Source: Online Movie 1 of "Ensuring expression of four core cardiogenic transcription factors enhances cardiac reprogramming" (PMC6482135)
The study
The authors use retroviruses to force mouse embryonic fibroblasts to express combinations of the cardiac transcription factors Gata4 (G), Hand2 (H), Mef2c (M) and Tbx5 (T), and test how far cells receiving each combination take on heart muscle cell features.

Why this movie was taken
It is one of four movies used to examine calcium in living cells, two with GMT (this one and Movie 2) and two with GHMT (Movies 3 and 4). The fibroblasts come from αMHC-Cre: Rosa26-GCaMP3 mice and were filmed two to three weeks after transduction with GMT. Green is the calcium reporter GCaMP3: it is made only in cells where the cardiac αMHC promoter has been switched on, and it is brighter when calcium rises. Single panel, green channel only, 30 frames of 672 by 512 pixels. No clock or scale bar is printed; frame interval and magnification are not stated for the movie.

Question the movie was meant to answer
Does the calcium signal in these GMT-transduced cells change over time and, if so, in which cells and in what pattern?

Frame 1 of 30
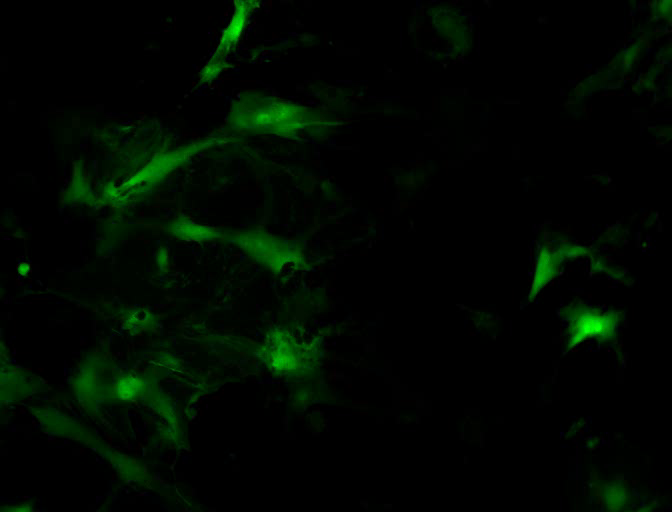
Two to three weeks after GMT transduction, a subset of these fibroblasts has opened the cardiac αMHC promoter far enough to make Cre, which switches on GCaMP3 from the Rosa26 locus. Because that recombination is permanent, the reporter shows that a cell activated the promoter at some point, not that it is now a working cardiomyocyte. GCaMP3 couples calmodulin to a GFP-based fluorophore and brightens as cytosolic calcium binds. In heart muscle, depolarization opens L-type channels, the entering calcium triggers ryanodine receptor release from the sarcoplasmic reticulum, and SERCA and the sodium-calcium exchanger clear it, giving repeated transients. The movie tests whether GMT cells have assembled any such cycling.

At this moment the reporter-positive cells are scattered and heterogeneous: some are long spindles with tapering processes, others are spread or star-shaped, and a few are small and compact. Most still look fibroblast-like, with no visible sarcomere striations. Some contain round reporter-free holes, probably vacuoles. Unconverted fibroblasts probably occupy some of the dark areas but would be invisible here. The cells differ greatly in brightness, yet one frame cannot separate high calcium from more GCaMP3 or a thicker cell body; only changes within each cell over time can.

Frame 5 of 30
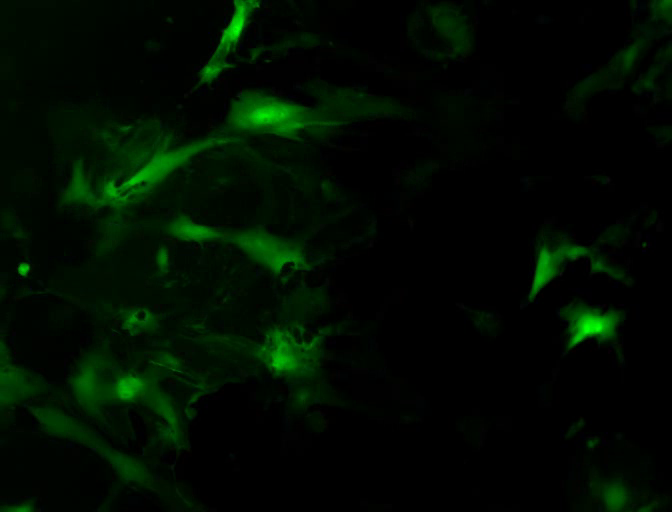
A subset of the reporter-positive cells is cycling cytosolic calcium, and each does so on its own schedule. The broad cell beyond the tip of the long spindle brightens at frame 2, dims and brightens again, so it clears calcium and releases it again. The thin, spread cell alongside that spindle rises at frames 2-3 and falls by frame 4. A previously almost invisible, tapering neighbour of the broad cell first brightens at its end next to the broad cell at frame 3, lights up to its tip at frame 4 and is already fading, so its release probably spreads along the cell. Two more low-calcium cells flash and clear: a faint one in the dark central area at frame 2, and a diffuse one beside the thin cell at frame 4.

Cell outlines stay fixed and nearby cells hold steady, which argues for calcium changes rather than focus or lamp drift. The brightest star-shaped cell and the spindles barely change, so their brightness probably reflects reporter amount or thickness. Some dark areas evidently hold GCaMP3 cells resting at low calcium.

The staggered timing shows no shared pacing. Ryanodine-receptor cycling is possible, but IP3-driven release, used by many non-muscle cells, would look similar; no contraction is visible.

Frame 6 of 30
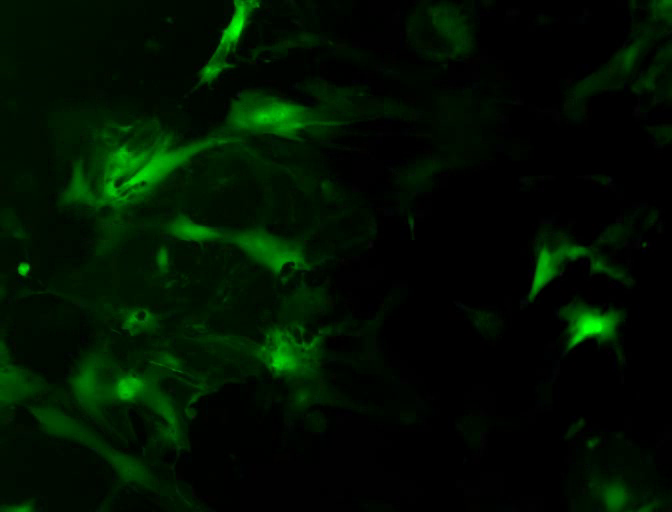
The thin, spread cell beside the long spindle releases calcium a second time. It had returned to low signal by frame 4, and it now brightens sharply within one frame interval, most strongly around the spindle's vacuolated end. So this cell, like the broad one, can clear its calcium, refill its store and release again, which a single leak or dying cell would not do. The patchy rise could mean local release, or simply thicker cytoplasm there.

Meanwhile the broad cell dims and its tapering neighbour keeps fading, probably as SERCA and plasma-membrane export remove calcium. One cell rising while others nearby fall strengthens the case for independent oscillators, with little effective gap-junction coupling. The spindle between them stays nearly steady.

Further away, in the dark central area, the faint cell that flashed at frame 2 has a thin process that now brightens, so this low-calcium region is active again. The cell body brightens much less; part of that gain comes with a general rise in background, but the process rises well beyond it. With the frame interval unknown, rise speed cannot separate ryanodine-receptor from IP3-driven release.

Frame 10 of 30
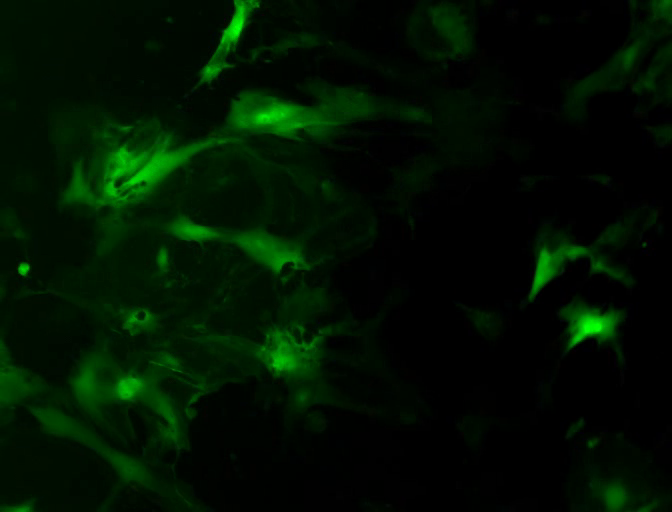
The thin, spread cell beside the long spindle completes another calcium cycle. Its signal falls at frame 7, is low at frame 8 and flares again by frame 10, once more strongest around the spindle's vacuolated end. Rises near frames 2, 6 and 10 suggest a fairly regular rhythm, as expected if its store must refill before the next release, though sparse sampling could hide faster cycles.

The broad cell peaks separately at frame 8 and then dims. Its tapering neighbour, at low calcium since its frame 4 transient cleared, begins a new release by frame 10: the half next to the broad cell and the far tip are lit while the stretch between them is still dim. Calcium therefore does not rise everywhere at once, as it would if an action potential opened channels along the whole cell together. A release wave starting from the ends is more likely. That it rises in the same frame as the thin cell is probably chance, since the spindle stays nearly steady and their earlier rises did not coincide.

Other cells act alone too. The faint central cell body brightens at frame 8, when its process has already dimmed, and a thin, ragged cell between the uppermost bright spindle and the broad cell flashes in the same frame. No cell visibly shortens, so these cycles show calcium handling but not beating.

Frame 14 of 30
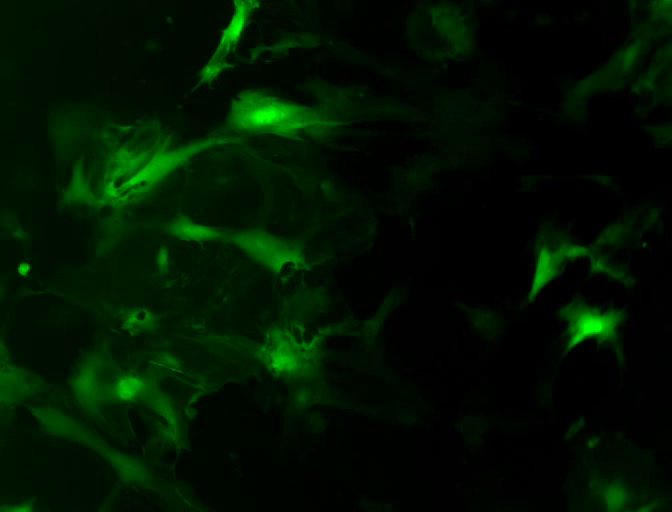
The oscillating cells keep cycling calcium. The tapering neighbour's release fills its middle by frame 11, completing the rise that began at its ends, and most of the signal beyond its base is gone one frame later. That is as fast as the thin, spread cell, which loses its frame 10 signal within one frame, so the two appear to remove calcium at similar speed. The thin cell flares again at frame 13 and is still high at frame 14; its gap of about three frames instead of four makes its rhythm only roughly regular.

The broad cell peaks at frame 11, dips at frame 12 and is bright again at frames 13-14. It now rises with the thin cell, yet at frame 11 it was high while the thin cell was low, so a shared pacemaker remains unlikely.

The faint central process brightens for a single frame at 13, seven frames after its last clear rise, and its cell body brightens slightly with it. The diffuse cell beside the thin cell and the ragged cell near the uppermost bright spindle each rise at frame 14; both released earlier, so they can recover and release again. The spindles and bright star-shaped cell stay nearly steady, and no cell visibly shortens. Calcium cycling therefore remains confined to a minority, its release mechanism unresolved.

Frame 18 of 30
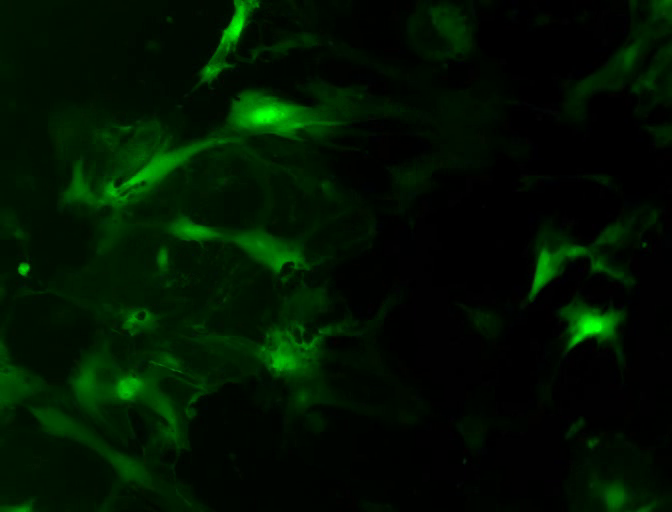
The calcium-cycling cells keep separate rhythms, and two now look repeatable. The thin, spread cell is low at frames 15-16, flares at frame 17 around the spindle's vacuolated end, and has largely cleared that calcium by frame 18. Its rises near frames 2, 6, 10, 13 and 17 keep a three- to four-frame spacing. The broad cell's tapering neighbour brightens near the broad cell at frame 15, is lit to its tip at frame 16, stays partly high at frame 17 and is low by frame 18; with releases beginning near 4, 10 and 16, it repeats about every six frames. It rises at frame 16 while the thin cell is low, so their shared rise at frame 10 was probably chance. Different store refilling or release thresholds could set these intervals.

The broad cell dips slightly at frame 15, recovers and then holds high through frame 18, without the deep falls it showed up to frame 12. Release or entry may now be outpacing its removal of calcium.

The faint central cell body and its process brighten together at frame 16 and are dim again at frame 17, one frame before and during the thin cell's flare, so they are not firing with it. Their joint rise suggests they may belong to one cell.

The spindles and star-shaped cell stay steady, and no cell visibly shortens. Regularity alone cannot distinguish ryanodine-receptor from IP3-driven cycling.

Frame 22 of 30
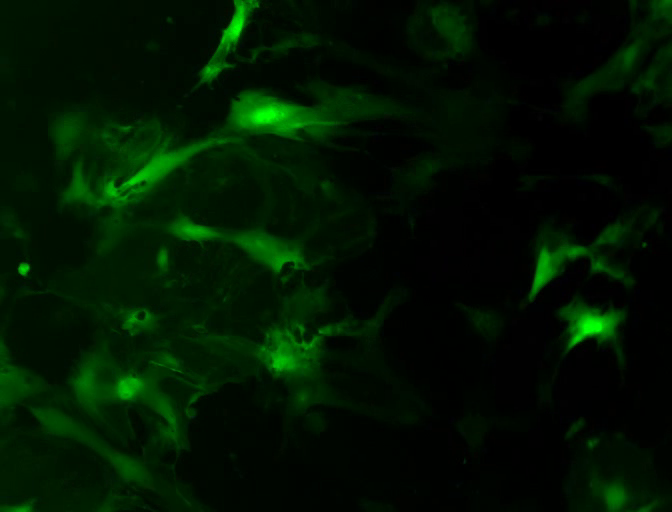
The calcium-cycling cells release again on their own schedules. The thin, spread cell flares at frame 20 around the spindle's vacuolated end, partly clears by frame 21 and is low by frame 22, keeping its three- to four-frame spacing. The broad cell's tapering neighbour brightens at both ends at frame 20, through its middle at frame 21, and is fading at frame 22. The same ends-first order at frame 10 supports a release wave spreading along the cell over about one frame. This release begins about four frames after the last, where six had been usual, so refilling or release threshold probably varies between cycles.

The faint central cell body brightens at frames 19-20, before and during the thin cell's flare, with its process following weakly at frames 20-21; both are dimmer by frame 22. The ragged cell near the uppermost bright spindle flashes at frame 19 and has cleared by frame 21.

The diffuse cell beside the thin cell brightens at frame 22, more strongly than at frames 4 or 14. It comes two frames after the thin cell's flare, but its earlier rises had no fixed delay, so signalling between them is not supported.

A ragged process of the vacuolated cell below the spindles has been brightening gradually since about frame 13, without cycling; slow calcium accumulation or thickening of the process could explain it. The broad cell stays high, the spindles and star-shaped cell change little, and no cell visibly shortens.

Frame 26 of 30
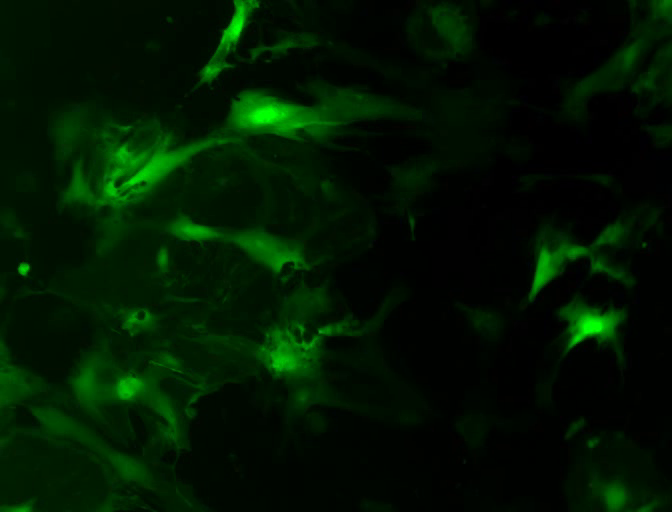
The broad cell's tapering neighbour releases calcium again, sooner than before. At frame 24 the half nearest the broad cell is bright with the front partway along and the far part still dim; by frame 25 the signal has reached the tip, and at frame 26 it is fading. A front caught midway is the clearest sign here of a wave of release travelling through one cell, in which calcium from one site sets off the next. Both ryanodine and IP3 receptors can support such a wave. Only about four frames separate the start of this release from the last, so its store or release sites may be recovering faster.

The thin, spread cell flares at frame 23, partly clears by frame 24, is low at frame 25 and flares again at frame 26. Its spacing is now about three frames, with no sign of rundown. The signal is again strongest around the spindle's vacuolated end, so this cell probably has a fixed thick or release-prone region there.

The diffuse cell beside it clears its frame 22 calcium by frame 23 and rises again at frame 26, this time in the same frame as the thin cell's flare, so the delay between the two cells is not fixed. The ragged cell is high over frames 23-25, longer than its earlier flashes. The faint central process is dim at frames 23-24 and lights up at frames 25-26. The spindles and star-shaped cell stay steady, and no cell visibly shortens.

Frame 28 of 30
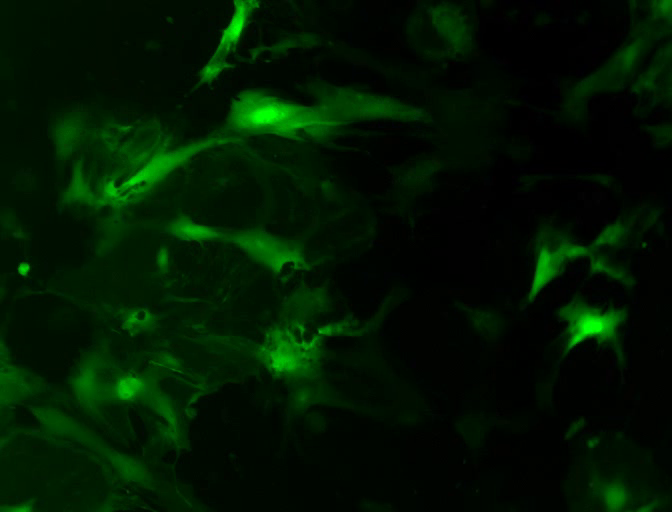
The broad cell's tapering neighbour and the diffuse cell both release calcium at frame 28, just as the thin, spread cell finishes clearing its own. The thin cell's frame 26 flare is still mostly present at frame 27 and low by frame 28, so it again removes calcium over about two frames. The neighbour, lit to its far tip at frame 28, peaked only three frames earlier. Its middle at frame 27 was still well above the level it reached between earlier releases, so it is now firing again before clearing fully. Faster release with incomplete removal would follow from more calcium entry or a fuller store.

The diffuse cell had only partly cleared its frame 26 rise when it brightens again, more strongly, at frame 28. It too is releasing at shorter intervals than earlier in the movie. Its rises have come zero to about three frames after a thin-cell flare, so an independent rhythm fits better than a signal from that cell.

The faint central process goes dark by frame 27, while the cell body beside it brightens slightly at frame 28. They have often risen together, so this may be uneven calcium within one cell rather than two cells. The broad cell holds at its high level and the spindles and star-shaped cell are steady, with no visible shortening.

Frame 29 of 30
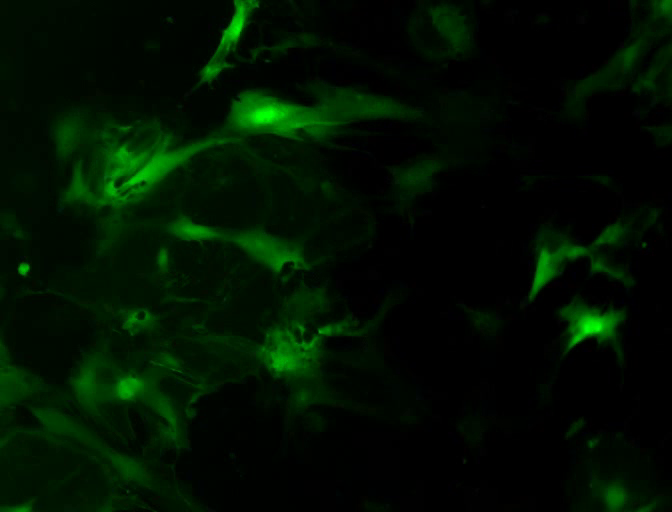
The thin, spread cell releases calcium again, three frames after its frame 26 flare, so its store has refilled once more and its recent three-frame rhythm holds. The signal rises within one frame beside the spindle's vacuolated end, while the spindle itself stays steady. The whole field is recorded dimmer in this frame, including the steady star-shaped cell, so small drops elsewhere do not show falling calcium; the thin cell brightens against that trend.

Allowing for that, the diffuse cell keeps the calcium it gained at frame 28 while the thin cell fires. Its earlier rises mostly cleared within one frame, so this one is lasting longer, through continued release or slower removal.

The faint central cell body brightens strongly while the nearby process stays dim. The two rose together at frame 16, so they could still be parts of one cell with uneven release, or separate overlapping cells. The broad cell's tapering neighbour starts to clear its frame 28 release, dimming first toward its tip, while the end beside the broad cell remains high. No cell visibly shortens, and the release mechanism remains unresolved.

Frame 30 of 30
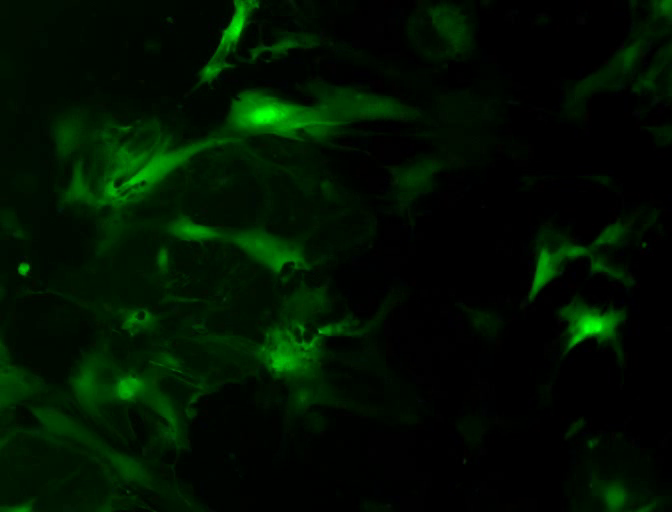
The thin, spread cell begins clearing the calcium it released at frame 29: its signal around the spindle's vacuolated end falls but is not yet low, matching the slower of its earlier clearances, probably by SERCA and membrane export. The spindle it overlaps stays steady. As it clears, the ragged cell between the uppermost bright spindle and the broad cell brightens again along its length, as it did at frames 8, 14, 19 and 23, so it is a true cycling cell with its own irregular interval. The broad cell's tapering neighbour stays close to its frame 29 level, and the diffuse cell and faint central cell body also remain high.

Over the movie, a minority of GMT cells repeatedly release and clear calcium, each at its own interval, while many reporter-positive cells stay nearly steady. αMHC promoter activation therefore does not by itself predict calcium cycling within this recording. The cycling cells are not fixed in behaviour either: the broad cell passes into a sustained high state and its neighbour fires at shortening intervals. Without shared pacing or visible shortening, this looks like partial, uncoupled calcium handling. The wave-like spread in the neighbour points to local release passed along inside the cell, but ryanodine-receptor and IP3-driven release remain unseparated.

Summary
GMT drove these fibroblasts to activate αMHC-Cre, which permanently switched on GCaMP3. The reporter therefore marks past promoter activity and brightens when cytosolic calcium rises. Several marked cells repeatedly raise and clear calcium, while others stay nearly steady. The thin, spread cell beside the long spindle flares around frames 2, 6, 10, 13, 17, 20, 23, 26 and 29, clearing within one or two frames. The broad cell's tapering neighbour peaks at frames 4, 11, 16, 21, 25 and 28 and at first clears as fast as the thin cell; later it fires sooner and clears less fully. Calcium does not rise everywhere at once in this neighbour but spreads along it over about a frame. The broad cell fluctuates until about frame 12, then stays bright. The diffuse cell (frames 4, 14, 22, 26, 28), the ragged cell (8, 14, 19, 23, 30) and a faint central cell also release repeatedly.

Repeated recovery implies working calcium removal, probably with store refilling through SERCA. Ryanodine-receptor release, IP3-driven release and calcium entry remain possible sources; in beating reprogrammed cells of another study, blocking L-type channels lowered transient frequency (PMC4579788). No cell visibly shortens, and elapsed times are unknown because the frame interval is not stated.

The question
Yes, calcium changes over time, but only in a subset of visible reporter-positive cells. The movie answers this part clearly. Frames 18, 23 and 25 show it best: the thin cell and the tapering neighbour are both low at 18, only the thin cell is high at 23, and only the neighbour at 25. The spindles and brightest star-shaped cell barely change.

The pattern is answered only partly. Cells repeat transients at different intervals without field-wide synchrony, but 30 frames of unknown spacing could miss faster cycles. Steady brightness does not prove absent cycling, and non-reporter cells cannot be assessed. The movie alone does not establish cardiomyocyte-type transients.

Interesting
1. The broad cell moves from fluctuation to a sustained bright state, clear at frames 18, 28 and 30, while its neighbour's peaks draw closer, from seven frames apart to three. Both could follow from more calcium entry or weaker removal. I am fairly sure of both changes, because they remain after allowing for the field-wide brightness drift and, for the broad cell, in its rim, which is not saturated; small fluctuations in its saturated centre could be hidden. The cause is unknown. Ratiometric imaging with calcium entry blocked would test it.

2. In the tapering neighbour, release starts near the broad cell, sometimes also at the tip, and fills the middle about one frame later; at frame 24 the front is caught midway. This suggests a regenerative release wave rather than an action potential raising calcium along the whole cell together. I am fairly sure of the order but not of the channel. Faster imaging with ryanodine, IP3-receptor or SERCA inhibitors, followed by staining the same cells for cardiac proteins, would test it.

3. The diffuse cell rises zero to about three frames after the thin cell's flares, with no fixed delay, and no pair involving the thin cell shows a reliable lag. Independent rhythms are the simplest reading, though 30 frames would miss weak gap-junction or ATP signalling. Longer recordings, gap-junction or purinergic blockers, and stimulating the thin cell alone would test it.

